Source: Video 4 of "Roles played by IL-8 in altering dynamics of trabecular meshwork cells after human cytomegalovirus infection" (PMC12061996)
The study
The authors culture human trabecular meshwork cells (from the eye's drainage tissue), infect them with human cytomegalovirus or expose them to the chemokines IL-8 or CCL2, and study cell movement, shape and contraction.

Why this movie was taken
The frames are labelled "Media", so it appears to be the medium-only condition, probably the comparison for the chemokine-treated cells; the file has no caption of its own, so this pairing is inferred. Cells were plated on fibronectin-coated wells in medium with 2% serum. Red is SiR-actin, a live stain for actin. Single panel, fluorescence time-lapse at 37°C and 5% CO2. The printed counter runs from 0 to 25 without a unit; it is probably hours, since the paper states imaging for up to 24 hours. Scale bar 50 µm.

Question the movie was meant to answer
How do the shape, protrusions and position of actin-stained cells behave over about a day in medium without added chemokine?

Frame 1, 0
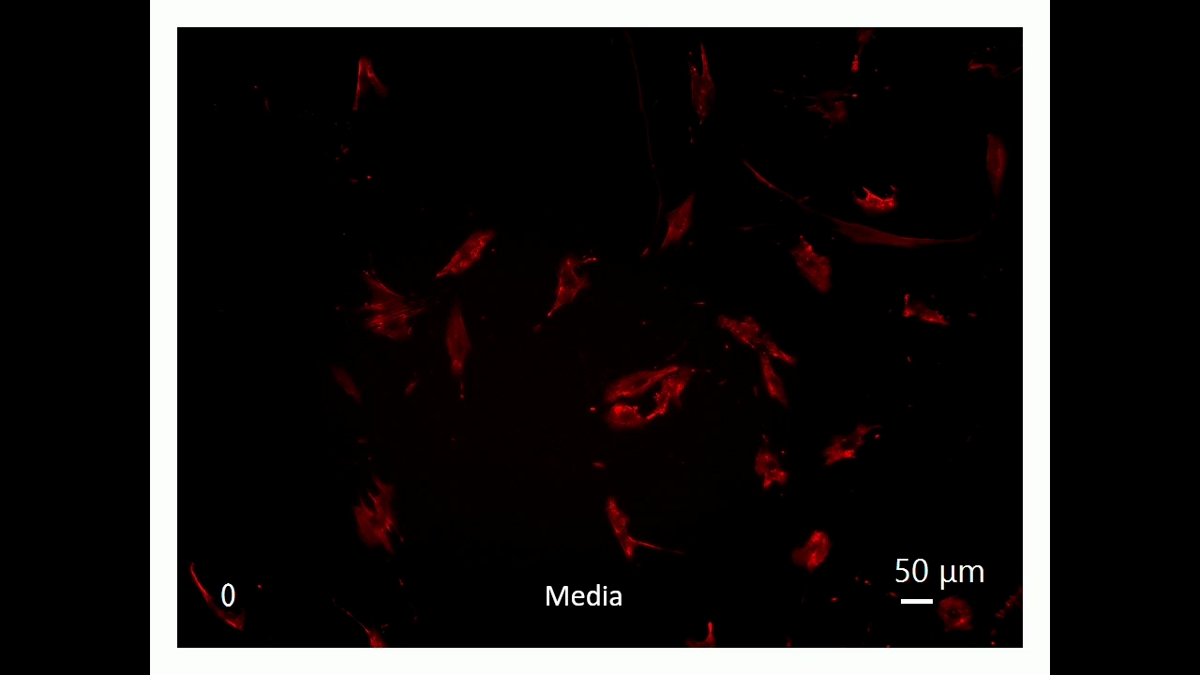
Trabecular meshwork cells cover the collagen beams of the eye's drainage tissue, where their actomyosin tone helps set how easily aqueous humour leaves. Here they sit on fibronectin, which integrins bind to couple the matrix to actin. In a crawling cell, actin polymerisation pushes the front outward, new adhesions hold it, and myosin II pulls the rear in. SiR-actin binds filamentous actin, so it reports protrusions, bundles and cortex, though as a jasplakinolide-derived probe it can itself slow actin turnover. With no chemokine added, the movie should show basal motility, supported by 2% serum and fibronectin; any movement cannot be credited to added IL-8 or CCL2.

At clock 0 the cells are already attached and spread, mostly as separate spindles or irregular polygons about 100 µm long, with open substrate around them. A small central group and a nearby pair touch or overlap. Their long axes share no obvious direction, as expected without an imposed cue. Several cells carry thin processes, either extending protrusions or tails not yet retracted, and one is drawn out over several hundred micrometres. Actin concentrates in ragged edges and puncta, while a few cells show streaks that are probably stress fibres. One frame cannot reveal which end leads, or whether any cell is migrating.

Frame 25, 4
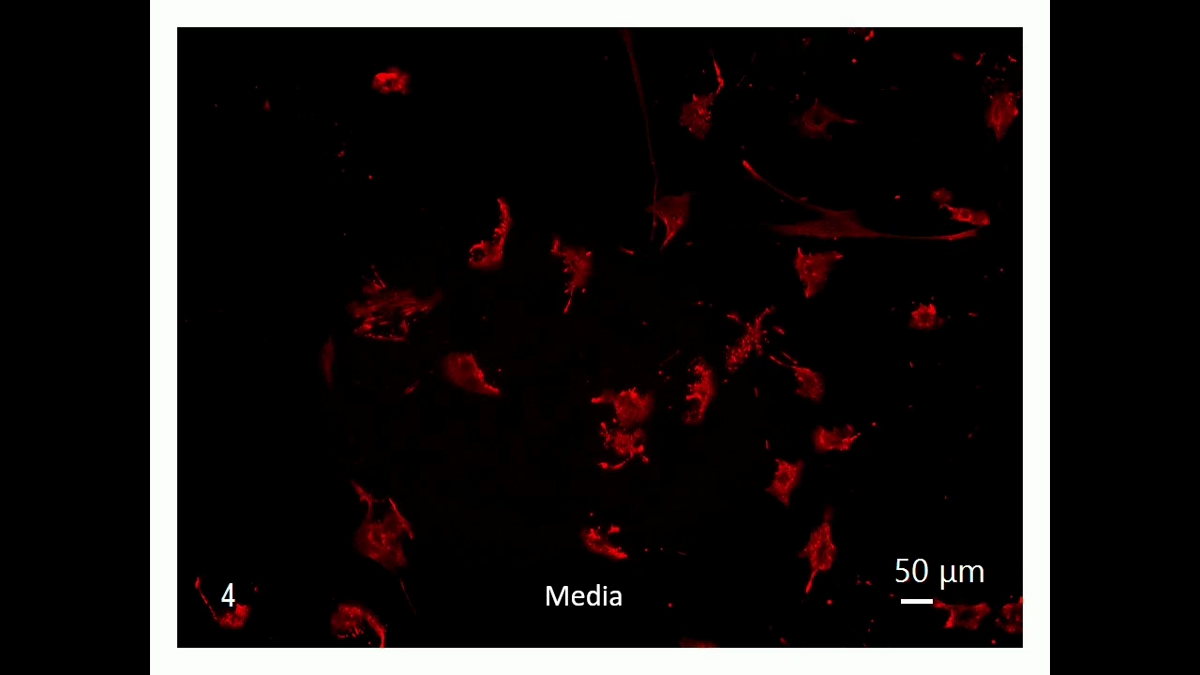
Without added chemokine, the cells keep remodelling and crawling, but as individuals with no shared heading. Many spindles draw in their ends and become shorter, more angular or branched. This fits myosin II pulling on the cell body while some adhesions hold, though contraction is inferred from shape. The central group pulls apart into separate cells by about clock 2, and the nearby pair separates too, one partner becoming branched and densely punctate. One cell below them leaves a thin actin-rich strand on the substrate after its body moves off, probably a broken retraction fibre.

Net movement varies widely: one cell near the long one travels steadily about 140 µm, roughly 35 µm per clock unit, while most shift less. The long cell keeps its anchored ends while its body broadens and slides along it.

The puncta and ragged rims may be adhesion-linked actin or retraction remnants; actin stabilisation by the probe or light stress could also contribute. SiR-actin signal rises by about a fifth in the typical cell, so their greater brightness probably reflects probe still entering rather than more filamentous actin.

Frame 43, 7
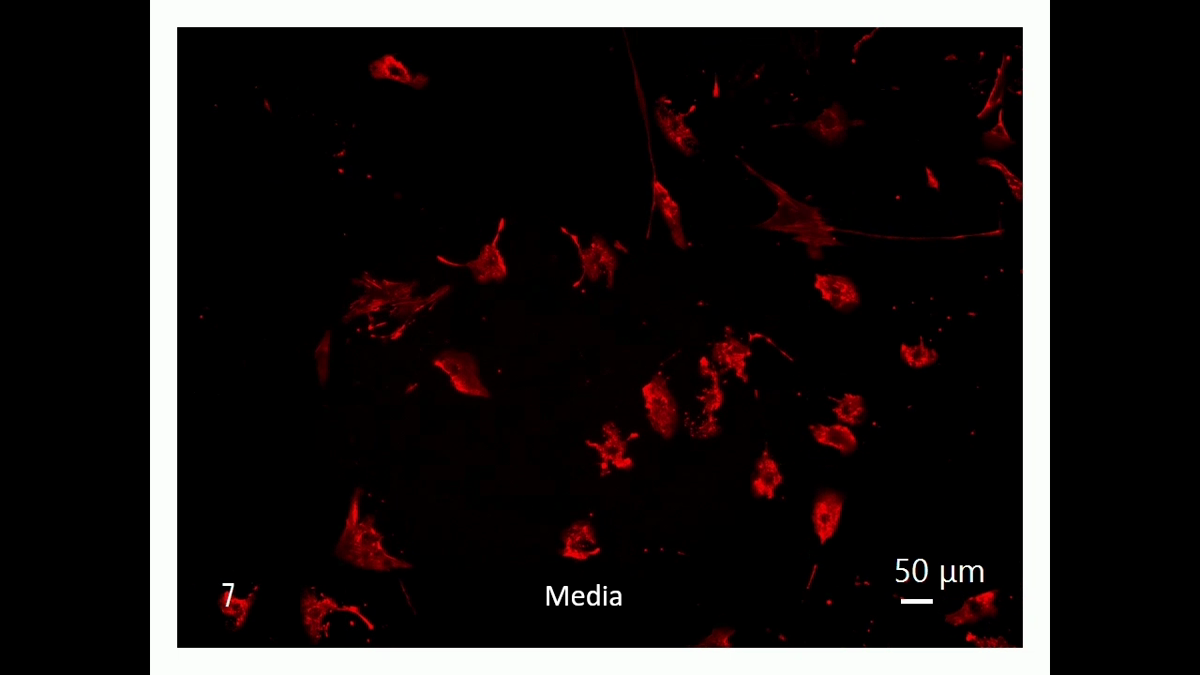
The cells keep crawling one by one, and their rears now show how they let go. A spindle near the lower right moves about 50 µm away from its thin process, which is left on the fibronectin as a detached actin-rich strand. Another cell likewise leaves strands behind as it travels roughly 70 µm, briefly touches a neighbour near clock 6, then separates. This supports the earlier retraction-fibre reading: the body probably pulls forward under myosin II tension faster than the rear adhesions release.

In the central pair, the upper cell stretches a process outward at clock 5, moves away from it and draws it in, ending as a compact oval; its partner stays nearby and becomes star-shaped. Other cells alternate too, one growing and withdrawing a long process, another becoming forked. The adjacent arc-shaped cell turns ragged and beaded, perhaps from uneven retraction or damage. The long cell keeps its thin arms while its body broadens sideways. Headings remain unshared.

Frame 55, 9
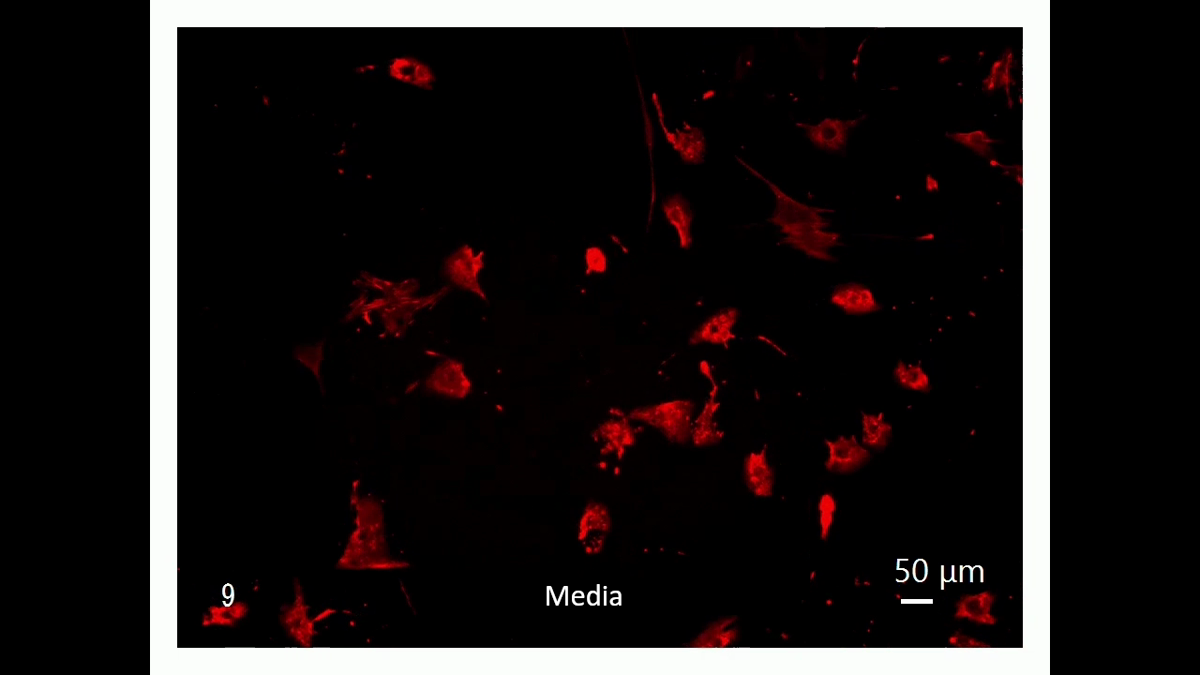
The cells still crawl singly, and this interval is dominated by retraction and release. The long cell finally lets go of its longest arm: the arm is still extended at clock 8, but by clock 9 its shaft has almost faded and its bright tip lies at least 130 µm closer to the body. Distal adhesions probably failed and stored tension pulled the arm in, although the faint line left behind makes breakage possible too. This ends the anchored state on that side, while the opposite arm still holds. Nearby, a spindle moves off the thin strand it had been touching.

Near the centre, the upper punctate cell touches the beaded one at clock 8, then pulls away, leaving its tail as a separate strand. The compact oval cell sends out a process, withdraws it and stretches sideways until it meets both neighbours.

Between clocks 8 and 9, two cells shrink abruptly into small, intensely SiR-actin-bright bodies, one keeping a short tail. Strong cortical contraction with loss of spreading fits; whether this is mitotic rounding, detachment or early death is not yet clear.

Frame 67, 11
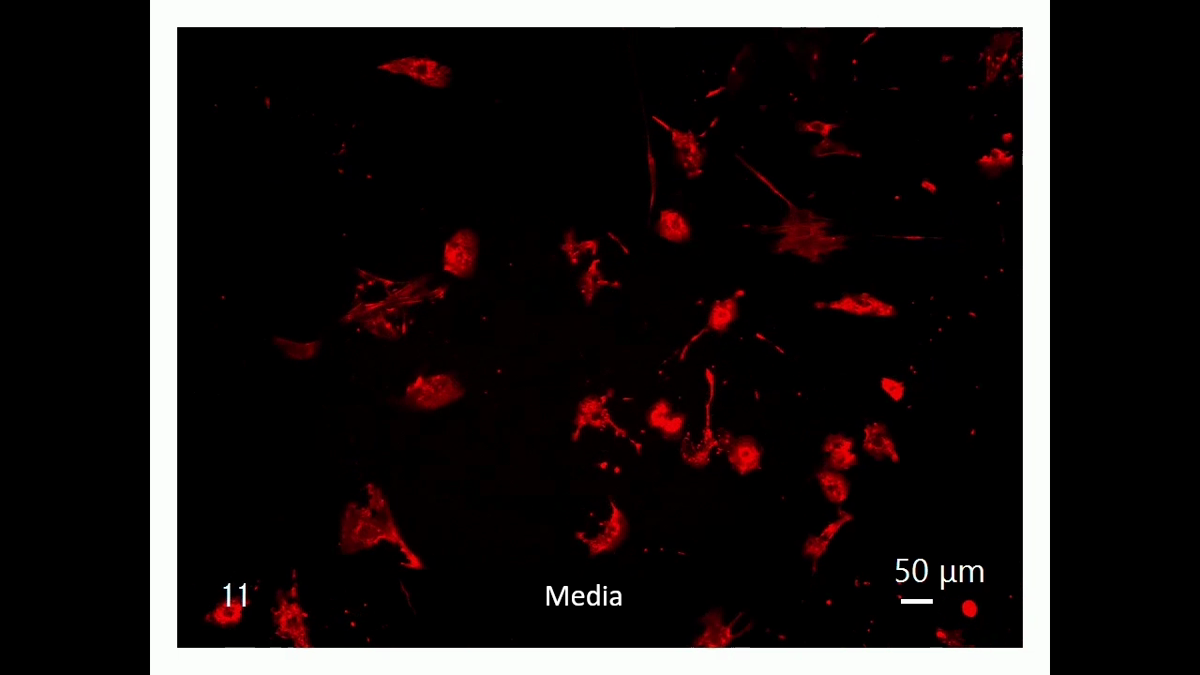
At least three cells now appear to divide, which largely answers the earlier question: the two compact, SiR-actin-bright cells were probably in mitotic rounding, not dying. By clock 10 each is replaced by two adjacent smaller cells, which spread and put out processes by clock 11. A star-shaped cell above the long cell repeats the sequence, rounding up by clock 10 and giving way to two small spread cells by clock 11. In other adherent cells, RhoA-driven cortical actomyosin rounds the cell, a contractile ring splits it, and daughters respread through integrin adhesions. Neither DNA nor a ring is shown here, so division is inferred from this sequence.

Two more cells, at the right and lower right, become small and bright by clock 11, and a central cell becomes compact and two-lobed; their fates remain open. Elsewhere crawling continues without a shared heading: the cell above the central group elongates, then draws its body together, leaving a trailing tail. Basal medium therefore supports probable proliferation, so new neighbours need not be migrants.

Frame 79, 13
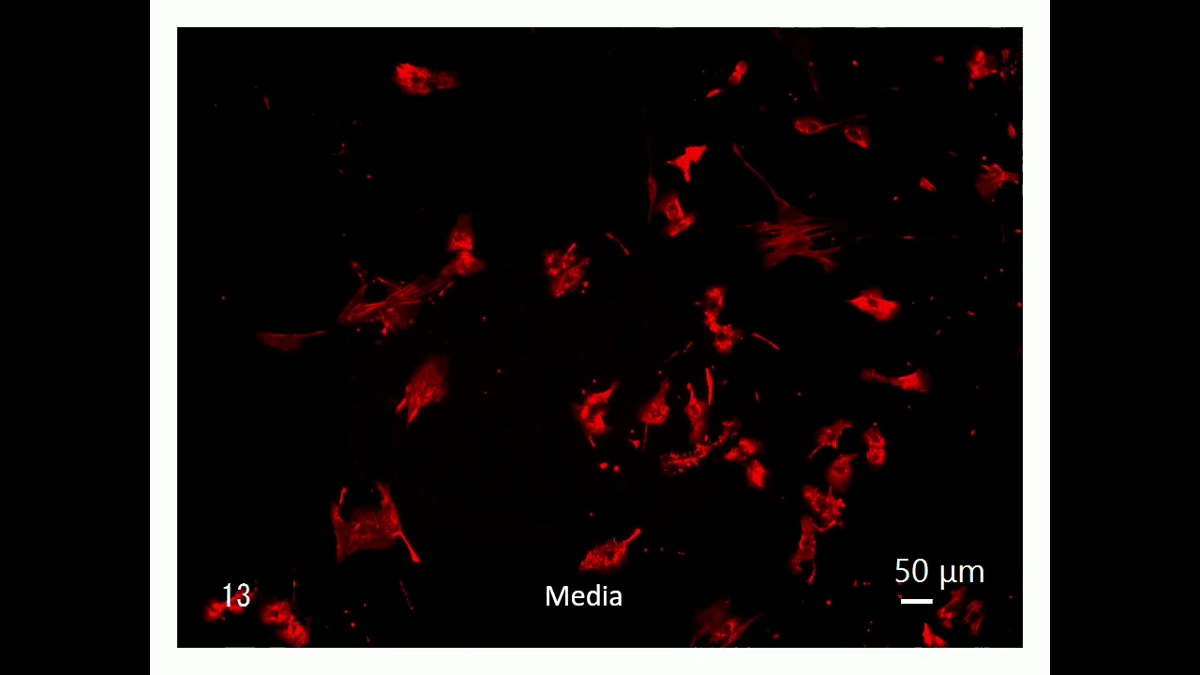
Division now dominates without added chemokine: about nine cells appear to become two within this interval, and several open fates resolve. The two-lobed central cell becomes two neighbours by clock 12, which spread and separate; the rounded lower-right cell also gives way to two. The oval cell beside the large fibrous one, two lower-left neighbours and the rounded cell beside the thin strand near the long cell become compact and SiR-actin-bright at clock 12, then pairs by clock 13. Near the centre, the cell that had gathered its body at clock 11 is two linked bodies by clock 13, and two rounded cells right of centre split too. Some show no compact stage; in HeLa cells rounding takes only about 14 minutes (PMC3763371), so sampling once per unit could miss it. The rounded cell at the right instead respreads as one spindle, so rounding alone does not prove mitosis.

Shape cycles continue. The crescent-shaped cell becomes a spindle with one process, and the long cell shows parallel bundles, probably stress fibres. The beaded arc hardly moves and loses its link to the upright process; it may be an overstretched cell or left-behind material.

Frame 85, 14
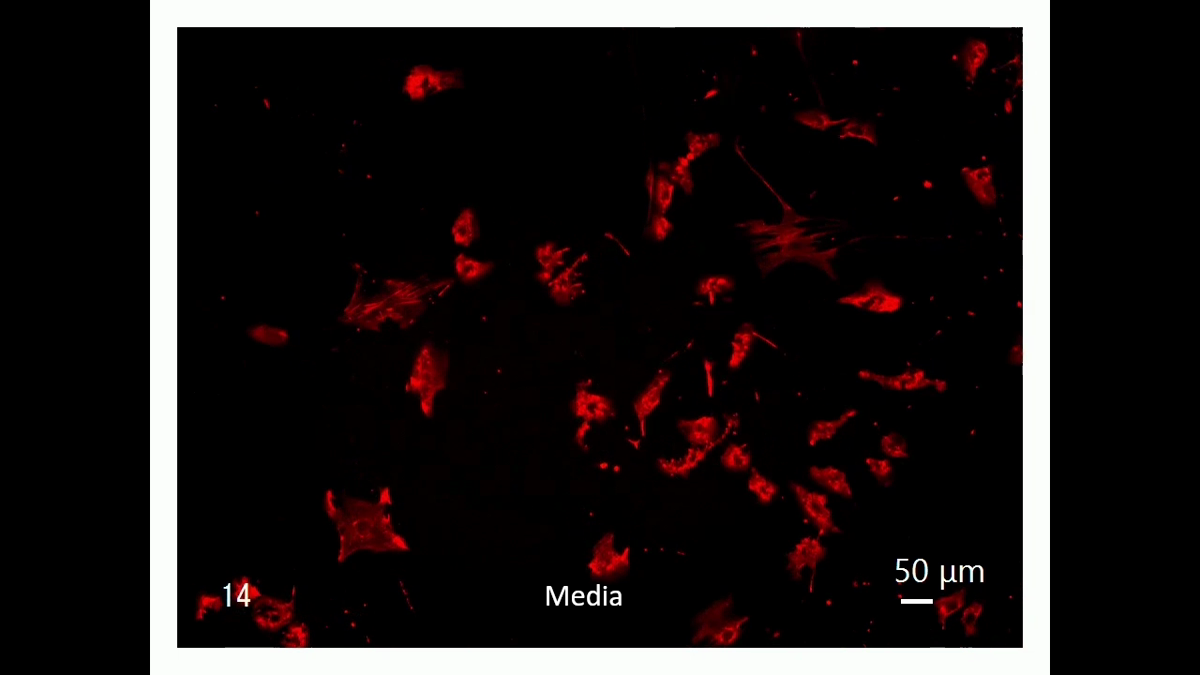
Probable daughter cells now disperse, suggesting that motility resumes soon after division. The pair beside the large fibrous cell loses contact, and each cell becomes a separate oval. The two bodies near the centre, a single cell at clock 11, lose the link between them and end roughly 100 µm apart. At the right, a compact two-lobed body becomes two cells, so another division is probably finishing, and the bright angular cell above the thin strand draws out into two parts still joined by a beaded neck. Renewed integrin adhesion and actin-driven protrusion probably pull such pairs apart; whether each neck is a cytokinetic bridge cannot be told from actin alone.

Retraction continues elsewhere. The slender spindle at the far left draws in its tail and becomes a short oval. The cell by the upright process moves about 40 µm away to touch the beaded arc, leaving the process behind as a free strand. The beaded arc stays put, still undecided between cell and residue. The large four-cornered cell shortens its arms and keeps inward-curved edges between bright corners, as expected if actomyosin tension pulls against corner adhesions.

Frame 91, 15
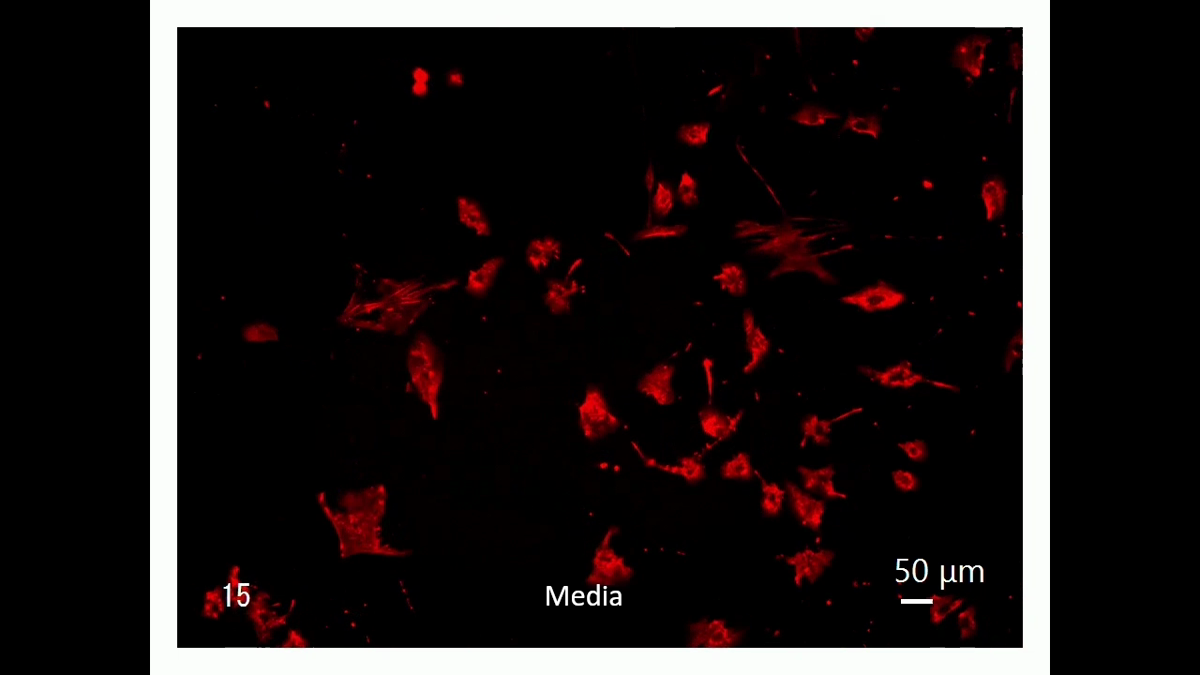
Contacts keep loosening, and another division is probably under way. The upper-left cell, spread with a short tail at clock 14, is now a compact, intensely SiR-actin-bright two-lobed body. This fits late cytokinesis, although the small bright fragment left beside it keeps blebbing or death possible until we see whether the lobes respread.

The chain beside the long cell breaks into separate compact cells and a thin spindle; the two parts of its bright upper cell become separate bodies, so that cell too probably divided. The spiky central pair parts, leaving a short strand between them, and the pair by the large fibrous cell widens its gap from about 60 to 100 µm. Weak adhesion between neighbours, with each cell pulling on its own fibronectin contacts, would explain this.

The beaded arc now shows that it is probably a living, overstretched cell: it gathers into a compact body with thin processes on both sides. Its neighbour again touches the upright process, so that strand may not have been fully abandoned.

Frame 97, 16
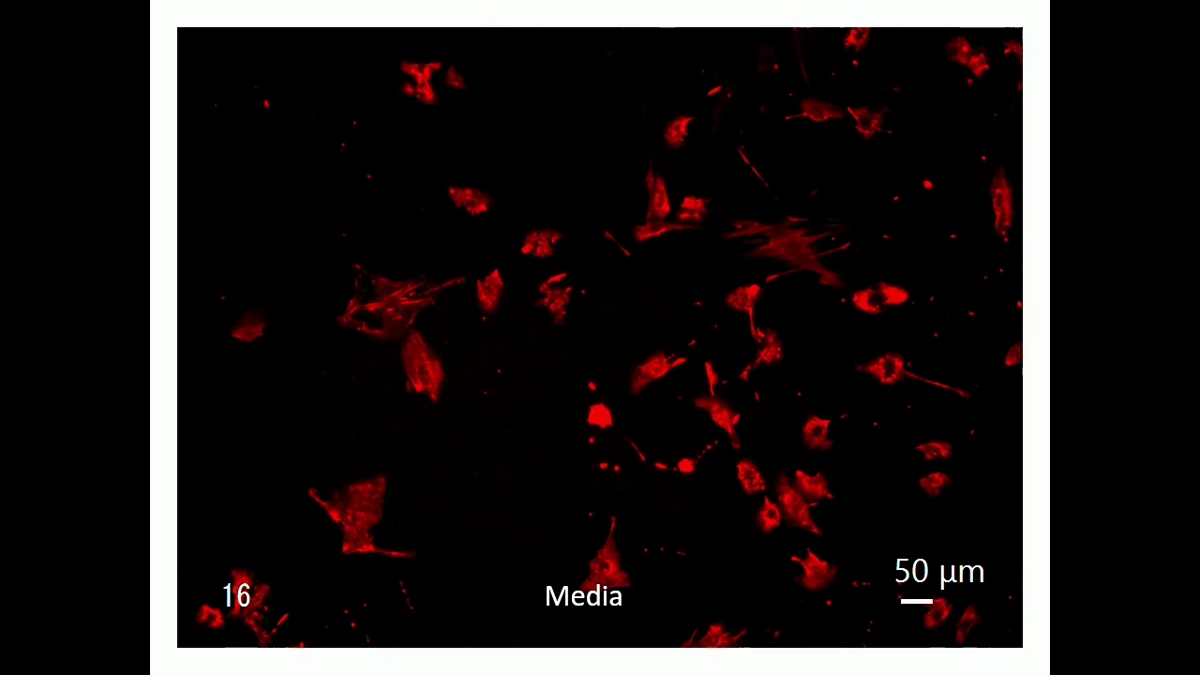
The upper-left cell now looks like it is finishing a division rather than dying: its two smooth, SiR-actin-bright lobes have become a broader, ragged, punctate patch, as expected when daughters rebuild integrin adhesions. Its lobes are not yet cleanly separate, and the small fragment beside it persists.

The long cell loses its second original arm. The arm was beaded but continuous at clock 15; now its base is gone, and about 75 µm of it stays on the fibronectin as a free strand. Here the neck near the body, not the distal adhesion, probably failed under tension.

Two more cells pull in and round up. The polygonal cell left of the beaded cell becomes a compact, intensely bright body with small actin-rich remnants around it, and the beaded cell's body condenses while its processes break into beads. The first may be entering mitosis; the second, after its long overstretching, could equally be degenerating.

Elsewhere, a cell below the long cell connects to its lower neighbour through a thin process, and another near the right draws in its tail. Two small cells at the right, probably sisters, shift about 30–45 µm the same way, but the wider population shares no heading.

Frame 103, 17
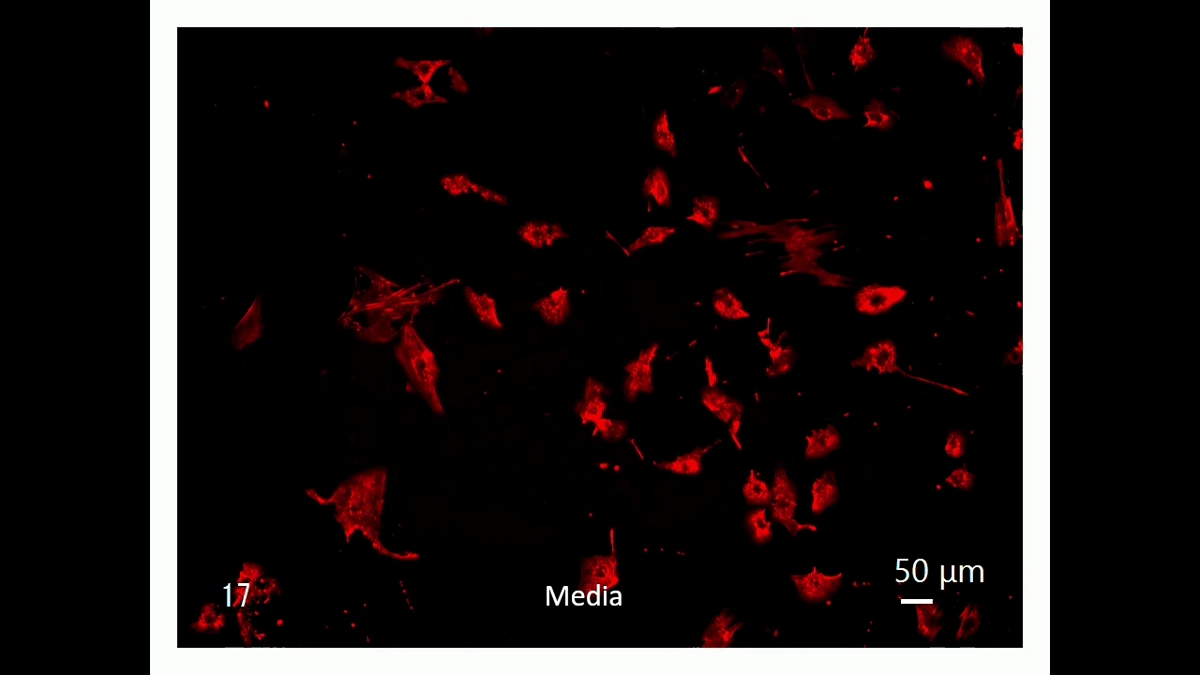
Two cells that had rounded up now respread, so cortical contraction gives way to renewed adhesion. The beaded cell's compact body flattens into a spindle about 100 µm long, again continuous with thin processes on both sides. This makes the degeneration I suggested unlikely. It probably kept retraction fibres attached to fibronectin and spread back along them; with only one cell visible, division is not supported. Its formerly rounded neighbour becomes a broader, ragged patch with two unequal lobes, either daughters emerging from mitosis or one cell respreading.

The upper-left division is clearer: its lobes have become two flattened cells, still touching at a narrow point, each spreading away from the other.

Elsewhere contacts release: the cell below the long cell loses its link and becomes oval, while its neighbour keeps a bright process. The L-shaped group above resolves into two cells. The far-left cell and the one beside the large fibrous cell elongate, but the population still shares no heading.

